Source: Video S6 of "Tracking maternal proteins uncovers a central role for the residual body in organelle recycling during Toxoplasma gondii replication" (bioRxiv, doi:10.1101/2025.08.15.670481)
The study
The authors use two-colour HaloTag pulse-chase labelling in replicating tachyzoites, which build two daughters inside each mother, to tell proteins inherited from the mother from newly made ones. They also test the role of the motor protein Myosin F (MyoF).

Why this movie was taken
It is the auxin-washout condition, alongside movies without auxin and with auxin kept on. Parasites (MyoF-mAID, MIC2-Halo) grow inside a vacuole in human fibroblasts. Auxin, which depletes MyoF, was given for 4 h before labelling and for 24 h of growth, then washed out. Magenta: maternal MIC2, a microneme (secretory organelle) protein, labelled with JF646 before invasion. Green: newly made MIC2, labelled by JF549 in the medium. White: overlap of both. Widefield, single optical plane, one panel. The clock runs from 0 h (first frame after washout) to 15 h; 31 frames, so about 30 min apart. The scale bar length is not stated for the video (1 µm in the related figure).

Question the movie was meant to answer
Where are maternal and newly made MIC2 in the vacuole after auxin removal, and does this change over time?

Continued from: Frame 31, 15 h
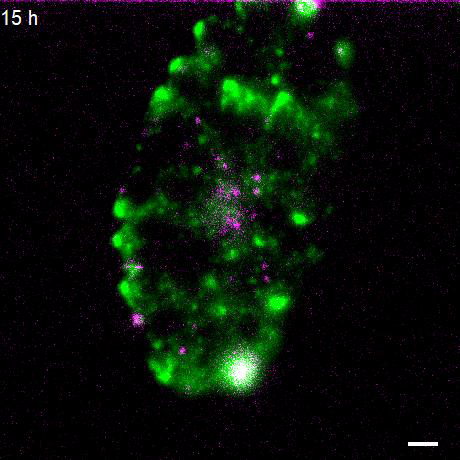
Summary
Toxoplasma tachyzoites store MIC2 in apical micronemes and must share it between two daughters at each division. In earlier work, maternal micronemes are recycled along actin with the residual body as a store (PMC6744512), and MyoF depletion traps micronemes there (PMC7880465).

At washout (0 h), new MIC2 filled outward-facing caps, while most maternal MIC2 lay in a central mass. From 3–4 h the parasites grew and made MIC2: total new MIC2 more than doubled by 4 h, also building up in the mass, and the vacuole's outline widened about threefold by 14–15 h. The central maternal signal held until about 4 h, then fell to less than half by 8 h. From 5 to 8 h there were three large deposits; one was not seen again after 8 h.

From about 10 h, the parasites resolved into a rosette with new MIC2 at the tips and a maternal-rich hub. The hub weakened again at 11 h and was a haze with puncta at 15 h, with under a fifth of the original central maternal signal, while an intense dual-labelled deposit at the periphery changed little. Resynthesised MyoF may have loosened the hub, but MyoF was not imaged, and rotation and focus repeatedly changed the view.

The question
Partly answered. At 0 h, maternal MIC2 is mainly central, with a minority as puncta in the caps, and new MIC2 is mainly at the outer ends. By 11–15 h, new MIC2 still dominates most tips. The central store has lost most of its maternal MIC2, and about 25 maternal puncta are scattered through the plane, against roughly 14 in the first 4 h. However, maternal signal outside the large deposits stays roughly constant, so the loss is not matched by a visible gain at the apices. A flank clump, small puncta in flank cells, a dual-labelled tip and the peripheral deposit remain. The steady peripheral deposit argues against bleaching as the only cause of the late hub loss, but turnover, dispersal below detection and a changed optical section remain possible.

The companion movies help but start from single parasites, so their clocks do not match. Without auxin, maternal MIC2 forms no lasting basal mass, and its signal still falls to about a third by 15 h. With auxin kept on, new MIC2 reaches the apices while a rounded body of both pools persists at 14–16 h. The hub's loosening fits partial MyoF-dependent recovery, without proving it.

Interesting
1. New MIC2 already fills the caps at 0 h, and it reaches apices with auxin kept on. Delivery of new micronemes may depend less on MyoF than recovery of maternal ones, in line with actin-independent de novo synthesis (PMC6744512) and apical micronemes staying in place after MyoF depletion (PMC7880465). Confidence is moderate, because residual MyoF is possible. Test: measure MyoF depletion and score both pools against an apical marker with auxin kept on.

2. A large dual-labelled deposit persists at the periphery as the hub loosens, resembling the body that persists with auxin kept on. It could be a residual-body-like store that MyoF cannot rescue, one parasite's oversized microneme store, or a damaged cell. I am confident it persists, although its identity was hard to follow around 9 h, and unsure what it is. Test: correlative electron microscopy, with pellicle and viability markers.

3. New MIC2 accumulates in the central mass by 4 h, and foci with little maternal signal surround the hub at 14–15 h. An equally bright maternal-only object outside the vacuole gives almost no new-MIC2 signal, so bleed-through is not the cause. The late foci could be daughter apices, vesicles leaving the Golgi, or misdelivered micronemes. Confidence is high that both exist, low on their cause. Test: three-dimensional imaging every few seconds to minutes with daughter-scaffold (IMC) and Golgi markers.

